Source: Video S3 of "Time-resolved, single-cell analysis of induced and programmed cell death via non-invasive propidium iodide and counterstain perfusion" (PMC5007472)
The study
The authors grow microbes in microfluidic chambers, perfuse them continuously with medium containing low-dose fluorescent dyes, and follow the state of single cells by time-lapse microscopy.

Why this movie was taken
It belongs to the yeast part of the work. Commercial baker's yeast (Saccharomyces cerevisiae) was pre-cultured for 48 h under nutrient limitation (YPD) or starvation (0.9% NaCl), then given fresh YPD in the device; which pre-culture applies here is not stated. Two rows show separate dye combinations: top, PO-PRO-1 with PI; bottom, CALg with PI. Columns: merge with phase contrast, counterstain, PI. PI (red, 0.1 µM) binds DNA and enters cells whose membrane is compromised. PO-PRO-1 (blue, 2 µM) is a smaller DNA dye used to report loss of membrane potential. CALg (green) is calcein made from CgAM by intracellular esterases, and is retained where ATPase-driven transport is absent. Yeast were imaged every 30 min; each row has its own printed clock in hours (top 0.2 to 13.9, bottom 0.0 to 13.7). Scale bar 5 µm.

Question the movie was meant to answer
How do the appearance and internal structure of individual yeast cells change over time, and when and where, if at all, does each dye signal appear?

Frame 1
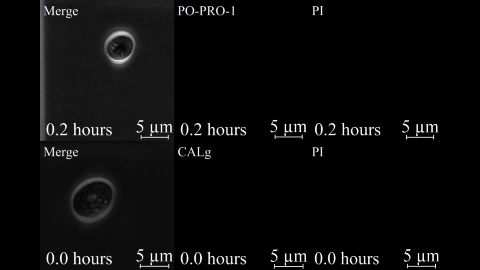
Two single yeast cells, each unbudded, have come out of 48 h of nutrient limitation or starvation and are now being perfused with fresh YPD. A yeast cell is a plasma membrane inside a stiff wall, enclosing a nucleus, mitochondria, lipid droplets and a vacuole. Its H+-ATPase, Pma1, pumps out protons to build the membrane potential that drives nutrient uptake, while ABC transporters use ATP to expel many foreign compounds. With sugar restored, a viable cell would be expected to restart glycolysis, grow and bud; a badly damaged one may lose its gradients and then its membrane barrier. The dyes probe these steps: PO-PRO-1 loss of potential, CALg esterase activity with failed export, and PI membrane breach.

Both cells still look structurally whole, with smooth outlines and a phase-dark, dense interior holding bright granules, perhaps lipid droplets or vacuolar inclusions. The upper cell is about 5 µm across and the lower about 7 µm long. Neither shows PI, so there is no sign of a breached membrane, and PO-PRO-1 is absent from the upper cell, consistent with a maintained potential. The lack of CALg below is ambiguous: active export, little esterase activity, or too little time for loading would all look alike. Absence of dye therefore does not yet prove that either cell can grow.

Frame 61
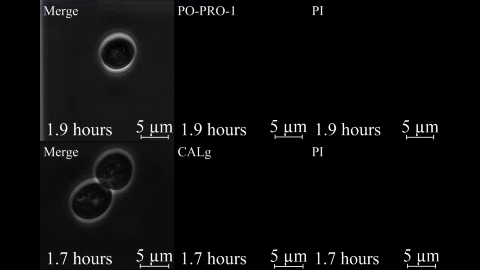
Both cells have resumed growth, but at different cell-cycle stages. The lower cell is unbudded at 0.2 hours, carries a small bud by 0.7 hours, and by 1.7 hours that bud is nearly mother-sized while the mother hardly enlarges. In budding yeast, Cdc42 directs actin cables that carry secretory vesicles into the bud, so new wall and membrane go there. Such an early bud suggests this large cell was already close to, or past, the Start commitment point. The pair remain joined; nuclear division and cytokinesis cannot be read here.

The upper cell stays unbudded but widens steadily from about 5 to 6 µm, probably G1 growth toward the size at which Cln3 and dilution of Whi5 permit Start. Its bright granules become fainter, perhaps as stored lipid is used or vacuoles reorganize, though focus could contribute.

PO-PRO-1 and PI stay absent, fitting energized, sealed membranes. Because the lower cell is growing, its missing CALg now fits active export better than metabolic inactivity, though poor loading remains possible.

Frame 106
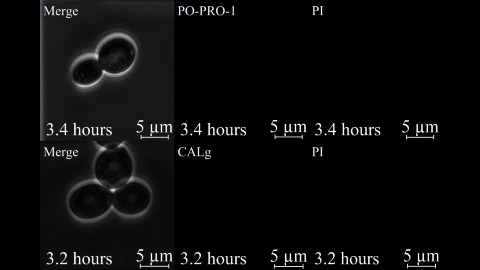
Both lineages are now proliferating. The upper cell, still unbudded at 2.4 hours, carries a small bud at 2.9 that is over half its length across by 3.4. This supports the earlier reading of G1 growth followed by Start, with Cdk1 and Cdc42 then directing secretion into the bud.

The lower mother puts out a second bud beside the first junction by 2.2 hours, about 1.5 hours after its first was seen, close to the usual cycle time in rich medium. Its large daughter buds at the same time, from the pole opposite the junction. Rebudding implies that mitotic exit reset both cells, though their nuclei are not visible. A daughter born nearly mother-sized probably needs little extra G1 growth, which would explain the synchrony. Distal daughter budding fits the bipolar pattern of diploids, as expected for commercial strains.

Inside the lower cells the bright granules fade, perhaps as reserves are used, leaving one pale central body in each by 3.2 hours. Such a body, already faintly visible in the founder at the start, is probably the vacuole, though a nucleus cannot be excluded. All dyes remain absent; repeated division makes metabolic inactivity an unlikely reason for missing CALg.

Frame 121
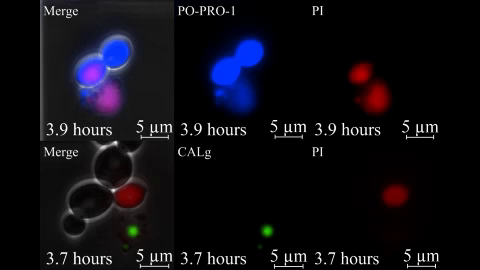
Within one 30-minute interval, cells in both lineages lose their barrier and apparently spill contents, without any dye warning at the previous time point. In the upper pair, the bud takes up PI, so its membrane is breached, and a cloud beside it binds both PI and PO-PRO-1, suggesting released nucleic acids. The mother shrinks clearly and the bud slightly, consistent with lost turgor. The mother is PO-PRO-1-bright but PI-negative: it has probably depolarized while still excluding PI, perhaps through an open neck, although the more concentrated PO-PRO-1 may simply enter sooner.

In the lower lineage, one cell, probably the mother's second daughter, becomes PI-positive and smaller, with debris beside it that carries only a faint PI haze. A CALg-bright body about 2-3 µm across lies in this debris and is not filled by PI. It is probably a sealed compartment that holds esterase but lacks effective export: the cell's expelled vacuole, which in yeast is usually 1-4 µm across (PMC9700044), or a resealed membrane vesicle. It shows that CgAM is present and cleavable, strengthening export as the reason intact cells stay dark. Its neighbours exclude PI and carry new buds, so death is cell-specific. Turgor overcoming weak growing wall is plausible; the trigger is unseen.

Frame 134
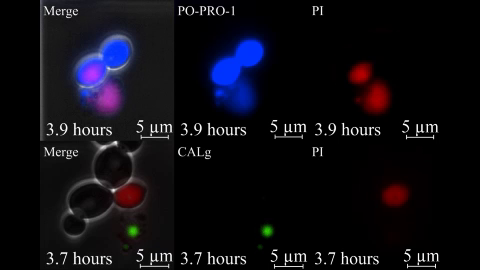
No biological time passes here: both printed clocks still read 3.9 and 3.7 hours, and the cells, released material and dye signals are unchanged. This is the same time point held on screen, so it cannot show whether the ruptured cells are stable, still leaking or recovering.

The held view does refine the upper pair's state. PI in the breached cell is concentrated in a central region smaller than the wall outline, which could mean unfinished PI entry, a nucleus or a collapsed protoplast, whereas saturated PO-PRO-1 hides any internal pattern. The released material binds PI nearly as strongly as that cell, and more of it in total, but binds PO-PRO-1 much more weakly, so the two dyes are not simply reporting the same amount of nucleic acid. Below, PI fills the dead cell more evenly, perhaps by binding RNA as well as DNA. Its attached neighbours still exclude PI and CALg.

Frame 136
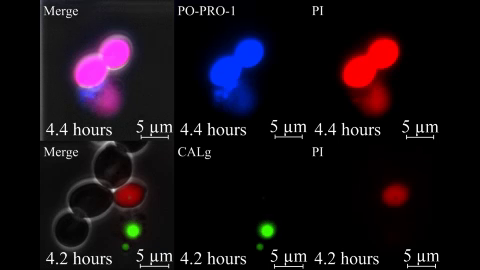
The upper mother has now lost its barrier to PI: it was PO-PRO-1-bright and PI-negative at 3.9 hours, and by 4.4 hours both partners are saturated with PI. This order fits depolarization followed by membrane failure, though faster entry of the smaller, more concentrated PO-PRO-1 remains possible. The bud's central PI at 3.9 hours was therefore probably partial loading, since PI has spread to fill the cell, probably binding RNA as well as DNA. The released cloud loses some PO-PRO-1 while its PI rises by roughly a tenth, so its nucleic acid has not simply washed away; continuing PI binding is the likelier reading.

Below, the dead cell is also still loading: its PI rises by nearly half between 3.7 and 4.2 hours. The CALg-bright body brightens and a smaller one beside it becomes distinct. Neither fills with PI, and only a faint PI haze clings to the debris around them, fitting sealed membranes that enclose active esterase without effective export. Meanwhile, the founder mother's newest bud, at the end away from the dead cell, expands from about 4 to 6 µm, showing that its secretion and turgor-driven growth continue beside a dead relative.

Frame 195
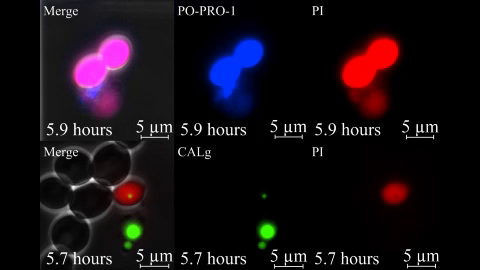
The surviving lower lineage has gone through another round of budding while its dead relative stays permeable. Neither large cell beside the dead one has a new bud at 4.7 hours. By 5.2 both carry buds about 4 µm across, which reach 6-7 µm by 5.7, and the cell farthest from the dead one appears to be starting a bud too. This comes about 1.5 hours after the previous buds, so the cycle is not visibly delayed, and neighbouring lysis evidently does not prevent polarized secretion. All these cells still exclude PI and CALg.

Inside the dead cell, whose PI levels off by about 5.2 hours, a tiny CALg spot, barely detectable at 4.2 hours, brightens steadily. A sealed compartment, perhaps a vacuole remnant or a vesicle, probably retains esterase product within a cell whose plasma membrane is open. The external bodies brighten until 5.2 hours, so residual enzyme activity outlasts cell death, then slip slightly by 5.7 while the inner spot still gains, an early hint that they are starting to leak.

The upper pair remains saturated and has not regrown; its released cloud keeps dimming, consistent with dispersal, nucleic acid breakdown or bleaching.

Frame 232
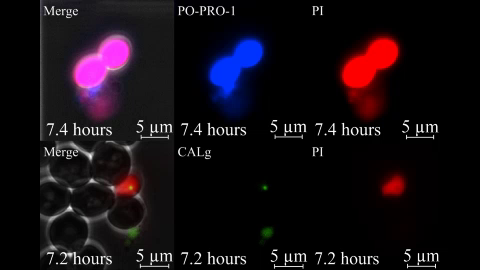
The CALg-bright bodies lose their barrier while the living lineage keeps growing. The large one drops sharply between 5.7 and 6.2 hours, then more slowly to a dim residue; the smaller one is nearly gone by 6.7. This fits calcein escaping through failed membranes, as expected if no metabolism repairs them. Bleaching alone is unlikely, since the CALg spot inside the dead cell persists, so that compartment is probably still sealed. The leaky remnants carry no more than a faint PI haze, suggesting they hold little nucleic acid.

The cell attached to the dead one produces another bud, about 4 µm across at 6.7 hours and 6 µm at 7.2, roughly 1.5 hours after its last. This bud reaches the residue by 7.2, after most CALg had gone, so contact did not cause the main loss. As it expands, the dead cell is displaced by about 1.5 µm and its PI-filled body changes from oval to wedge-shaped, presumably because it has no turgor to resist turgid neighbours. Living cells still exclude both dyes; at 7.2 several show small pale bodies, probably vacuoles, while still budding.

The upper pair stays permeable; its released cloud fades further and shifts sideways beneath the bud without covering more area.

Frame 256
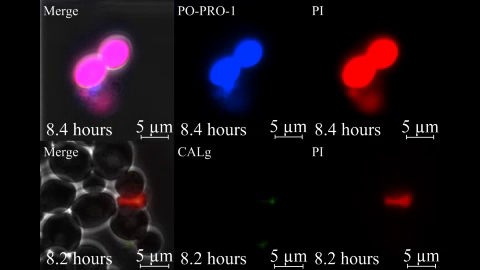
Turgor-driven growth of the living cells is now crushing the dead one. At 7.7 hours its PI signal lies partly under a rounded body; by 8.2 that body is a distinct, PI-negative cell about 5 µm across, probably a bud of the large cell above, and the dead cell is squeezed into a band roughly 2 µm thick between it and the neighbour below. This supports the lost-turgor reading: the dead wall is deformable, while living walls are held taut by osmotic pressure. About three-quarters of the PI signal stays in the band, so most of the nucleic acid probably remains trapped; some may be expelled or out of focus.

The daughter below, itself budded off around 6.7 hours, carries a 2 µm bud at its outer side by 7.7, enlarging to over 4 µm by 8.2. Another bud appears among the inner cells by 8.2, all without dye.

The dead cell's CALg spot dims and smears by 8.2, perhaps because compression opens its sealed compartment. The external residue, pushed outward by the growing daughter, almost disappears. The upper pair remains permeable, and its released cloud contracts back toward it between 7.9 and 8.4 hours, so the material shifts rather than only dispersing.

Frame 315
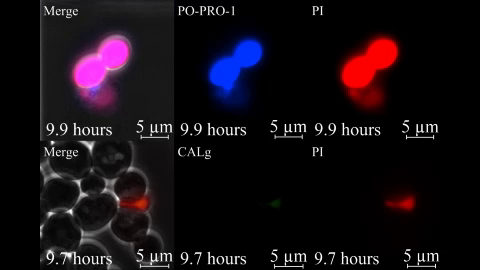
Growth of the living lower lineage has slowed sharply. After budding roughly every 1.5 hours, its visible cells start no clear new buds between 8.2 and 9.7 hours, and existing buds hardly enlarge, staying near 4-5 µm. Crowding may restrict local flow and nutrients or mechanically oppose expansion; in other work, growth-induced pressure in confined chambers inhibits yeast growth and division (PMC11809470). Yet cells on the colony's free edge, facing open medium, stop too, so confinement alone is a doubtful cause.

The large cell at the colony's upper edge develops a pale, rounded compartment by 8.7 hours, which becomes several irregular lobes by 9.2. Similar but fainter patches appear in neighbours. These are probably vacuoles enlarging and remodelling, as yeast do under nutrient or osmotic stress, although lipid stores or a focus change could contribute; similar bodies seen briefly at 7.2 hours, during active budding, show that they are not specific to the slowdown. PI and CALg remain absent, consistent with sealed membranes and continued dye export.

The dead cell becomes a wedge, its PI-bound contents thinned between the neighbours and wider at the free edge. Its CALg now forms a dim, diffuse patch there, supporting rupture of the inner compartment, while the external residue disappears by 8.7. The upper pair stays permeable, its cloud slightly fainter.

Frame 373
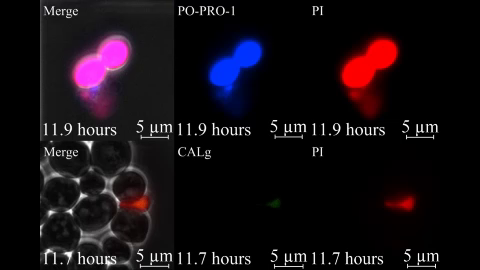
The living lower lineage has almost stopped proliferating but remains structurally intact: no clear new bud appears over these 2 hours, longer than its earlier 1.5-hour cycle, and the large cells keep nearly the same size. This strengthens the earlier sign of slowing growth. Nutrient depletion in the crowd, mechanical confinement or stress could each arrest cells. The small daughter that appeared beside the founder by 8.2 hours still sits against it, well below full size, so bud growth has stalled too; without a nuclear marker the arrest point cannot be identified. Between 10.2 and 10.7 hours, the small outer daughter leaves its position and a similar cell appears beneath the cluster, so it has probably separated or pivoted.

Small rounded pale bodies become more numerous in the cell at the colony's lower inner side, consistent with vacuole fragmentation or lipid storage. The upper cell's lobes fade by 10.2 hours, so remodelling is reversible or partly focus-dependent.

The dead wedge barely changes shape, fitting stalled compression by its neighbours, while its faint CALg patch brightens by about a third, so the remnant still gains some calcein. All living cells still exclude PI and CALg. Above, the permeable pair is static; its released material stretches away late, perhaps drawn by flow.

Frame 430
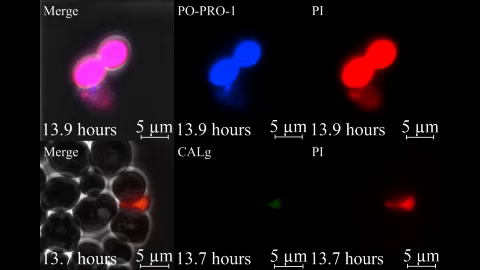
The living lower lineage stays arrested or very slow-growing, but its cells are still remodelling internally. No clear new bud appears over another 2 hours, making about 5.5 hours without one, and cell sizes hardly change. In the cell at the dead wedge's inner tip, several small pale bodies give way, with fluctuation, to one rounded body about 2 µm across by 13.7 hours. Vacuole fusion would explain this, although organelle movement through focus could contribute. Living cells still exclude PI and CALg, so slow growth is not accompanied by detectable membrane failure or loss of export; whether they can resume division is untested.

The dead wedge keeps its shape, consistent with stalled compression, but its PI rises by about a fifth and its faint CALg by nearly a third. It probably still takes up dye from the perfused medium, though a focus change could contribute. Above, the released cloud draws back toward the permeable pair between 12.4 and 12.9 hours and then holds, as it did at 8.4. The late stretching was therefore reversible rather than steady dispersal: the material is probably a tethered, nucleic-acid-rich gel that shifts with flow.

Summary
Budding yeast proliferate by pumping ions and nutrients across a sealed membrane, directing secretion into a bud, and expanding it by turgor against a growing wall. Both founders resumed growth in fresh YPD: the lower budded by 0.7 hours, the upper by 2.9 after enlarging unbudded. By 3.9 hours (top) and 3.7 (bottom), cells in each lineage had apparently ruptured. The upper bud was PI-positive while its mother bound only PO-PRO-1; by 4.4 hours both had filled with PI, and they never regrew. In the lower row one cell died, loading PI until about 5.2 hours, while its relatives continued budding about every 1.5 hours. CALg-bright bodies beside it, probably its expelled vacuole or resealed vesicles, brightened until about 5.2 hours, then collapsed between 5.7 and 6.2. Living neighbours squeezed the dead cell into a thin band by 8.2 hours, consistent with its lost turgor. No clear new bud appeared among the visible survivors after that, although their internal pale bodies, probably vacuoles, kept remodelling. Survivors excluded PI and CALg throughout.

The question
The movie answers this partly. Timing and place are clear: no dye through 3.4/3.2 hours; at 3.9/3.7 hours PO-PRO-1 in both upper cells and the released cloud, PI in one upper cell, the cloud and one lower cell, and CALg only outside cells. PI fills both upper cells by 4.4 hours; a CALg spot inside the dead lower cell is clear from 4.7, smeared by 8.2, and its faint remnant slowly brightens to 13.7. Living cells lose their bright granules and show a pale central body; pale compartments multiply briefly at 7.2 hours and persistently after 8.7. Organelle identity, the trigger of death and any sequence shorter than 30 minutes remain unresolved, as does whether PO-PRO-1 truly precedes membrane failure. The study's caption calls the CALg-accumulating structure an autophagosome, but nothing here marks autophagy, and at 2-3 µm the main body is closer to a yeast vacuole (1-4 µm) than to an autophagosome (300-900 nm; PMC9700044). With two founders, frequencies cannot be judged.

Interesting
First, death struck growing cells, within the same half-hour interval in both rows. Weak bud walls or a shared disturbance such as a pressure pulse could explain it; two events could also be coincidence, so confidence is low. Faster imaging of many cells, with logged pressure, osmotic support and wall-integrity reporters, would separate these.

Second, bodies beside the dead cell gained CALg for about 1.5 hours, then dimmed, the large one abruptly and before a growing bud touched it. They are probably sealed compartments with working esterase and no effective export; confidence is moderate. Membrane, vacuole and Atg8 markers would show their origin, and a dye-free wash would test continuing production.

Third, surviving cells stopped visibly budding after about 8.2 hours despite perfusion, including those facing open medium. The slowdown is fairly certain among visible cells; crowding, local depletion or inhibitory products are guesses. A similarly crowded colony in the study's Video S7 still shows new buds at 10.3 and 11.3 hours on its own clock, so crowding alone may not suffice, though its conditions may differ. Whi5 and vacuole reporters, faster flow and wider chambers could distinguish arrest, starvation and confinement.

